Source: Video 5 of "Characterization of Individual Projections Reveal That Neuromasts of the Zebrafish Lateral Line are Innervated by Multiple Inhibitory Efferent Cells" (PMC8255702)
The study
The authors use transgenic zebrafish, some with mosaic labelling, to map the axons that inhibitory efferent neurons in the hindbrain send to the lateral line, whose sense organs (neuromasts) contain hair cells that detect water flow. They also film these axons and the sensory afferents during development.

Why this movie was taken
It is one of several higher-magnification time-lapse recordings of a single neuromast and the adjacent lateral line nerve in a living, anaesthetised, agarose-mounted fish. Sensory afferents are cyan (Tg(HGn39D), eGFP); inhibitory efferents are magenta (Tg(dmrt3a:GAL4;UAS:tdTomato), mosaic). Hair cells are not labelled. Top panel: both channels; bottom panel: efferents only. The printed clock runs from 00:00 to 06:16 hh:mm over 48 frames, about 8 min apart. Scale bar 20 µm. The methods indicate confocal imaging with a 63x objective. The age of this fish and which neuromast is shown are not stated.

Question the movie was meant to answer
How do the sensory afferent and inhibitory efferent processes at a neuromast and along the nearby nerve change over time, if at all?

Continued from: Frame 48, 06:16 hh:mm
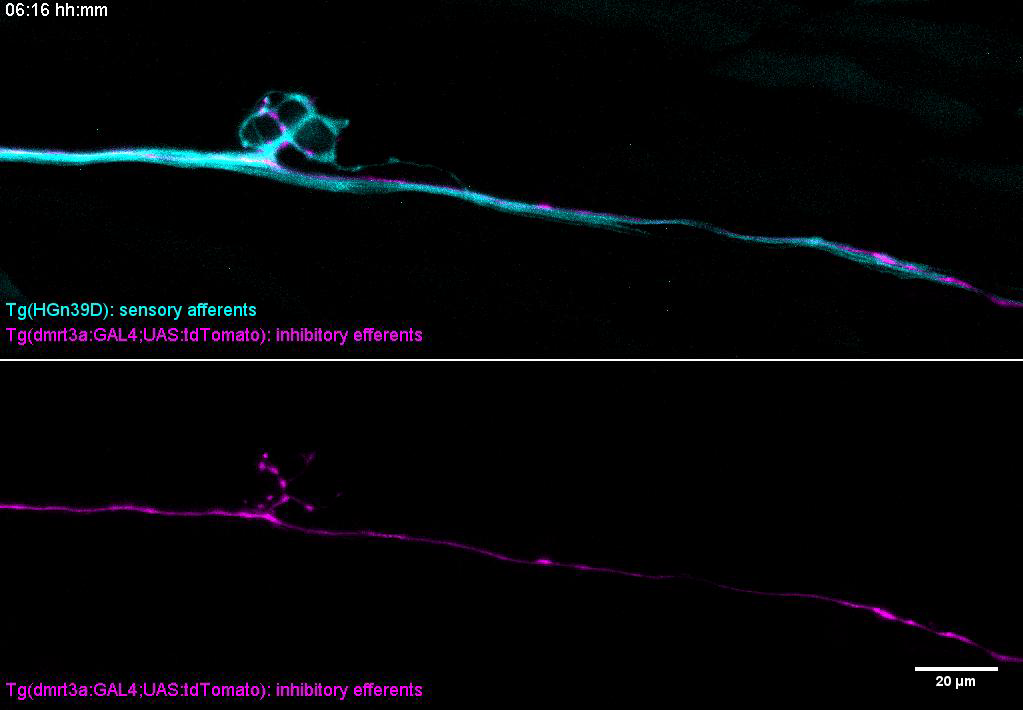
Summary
Lateral line hair cells signal water flow to sensory afferents, while hindbrain efferents return along the same nerve and, as other work shows, damp hair-cell output (PMC8545859). Here the afferents already had a looped terminal at the neuromast and continued tailward, and one tdTomato-labelled efferent was still growing along them. Its growth cone gained about 45 µm by 00:40, slowed, paused from about 02:00 to 03:20, then resumed and reached the field edge by 04:08, at least 110 µm from its start. A thin leader usually probed first, and the thicker, tdTomato-filled bulk followed. Most shaft swellings proved transient, so they were probably mobile cytoplasm or cargo.

The efferent's twig at the neuromast lost two faint deep ends within 16 minutes, stayed a few beads with one brief probe, and reached deep again at 03:36. From 04:48 it filled, curved around one afferent loop, then branched while part of the arc faded. The main afferent loops persisted, but thin strands closed and opened spaces at the arbor's edges, and one side branch grew to at least 55 µm, withdrew, and then repeatedly regrew and withdrew.

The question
Both axon types change, in different ways. The efferent extends along the nerve in bursts, clearly seen by comparing 00:00, 00:40, 03:04 and 04:08, and later elaborates a branched twig in the neuromast (04:40 versus 06:16). The afferents keep their main bundle and most of their loops, add a small outer loop by about 02:00, and carry a side branch that probes and retracts (00:40, 01:44, 03:04, 04:40, 06:16). In the last hour a loose afferent strand and the bundle near the field edge fade; because the efferent dims there too, this may be loss from the imaged depth. The movie answers clearly that both remodel during these six hours. It answers only partly what this achieves: hair cells and synapses are unlabelled, mosaic labelling hides other efferents, some twig change could be dye-like filling of existing processes, and this is one neuromast.

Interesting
1. The efferent's twig probes early but branches only after its main growth cone has left the field. Later work by the same group describes collaterals appearing hours after the growth cone has passed, and suggests Artemin from the neuromast as an attractant (PMC13061224). Resources may also shift from extension to branching, but in another recording of this series short twigs appear at a neuromast while the main cone is still advancing, so extension need not stop first. The order is clear here; the cause is speculative. Film more axons with labelled hair cells, laser-cut the leading axon to see whether branching starts early, and block Artemin signalling.

2. The growth cone stays on the afferents yet stalls for over an hour while its leader still probes. Afferents may supply the track, with a local cue or unstable protrusions causing the pause. Following is clear; its cause is unknown, since Schwann cells could be the substrate. Ablate afferents or glia separately, and image actin and microtubules during pauses.

3. The afferent side branch repeatedly regrows near its earlier path, meeting or overlying the nerve by 06:08. A persistent unlabelled substrate, such as interneuromast cells, may guide it, or the part nearest the arbor, which never withdraws, may simply steer it. A diffusible attractant is another possibility: in other work, ectopic secreted Sema7A draws highly motile afferent neurites (PMC11318972). The repetition is fairly certain; the guide is a guess. Label interneuromast cells, ablate them, and follow the branch for days.

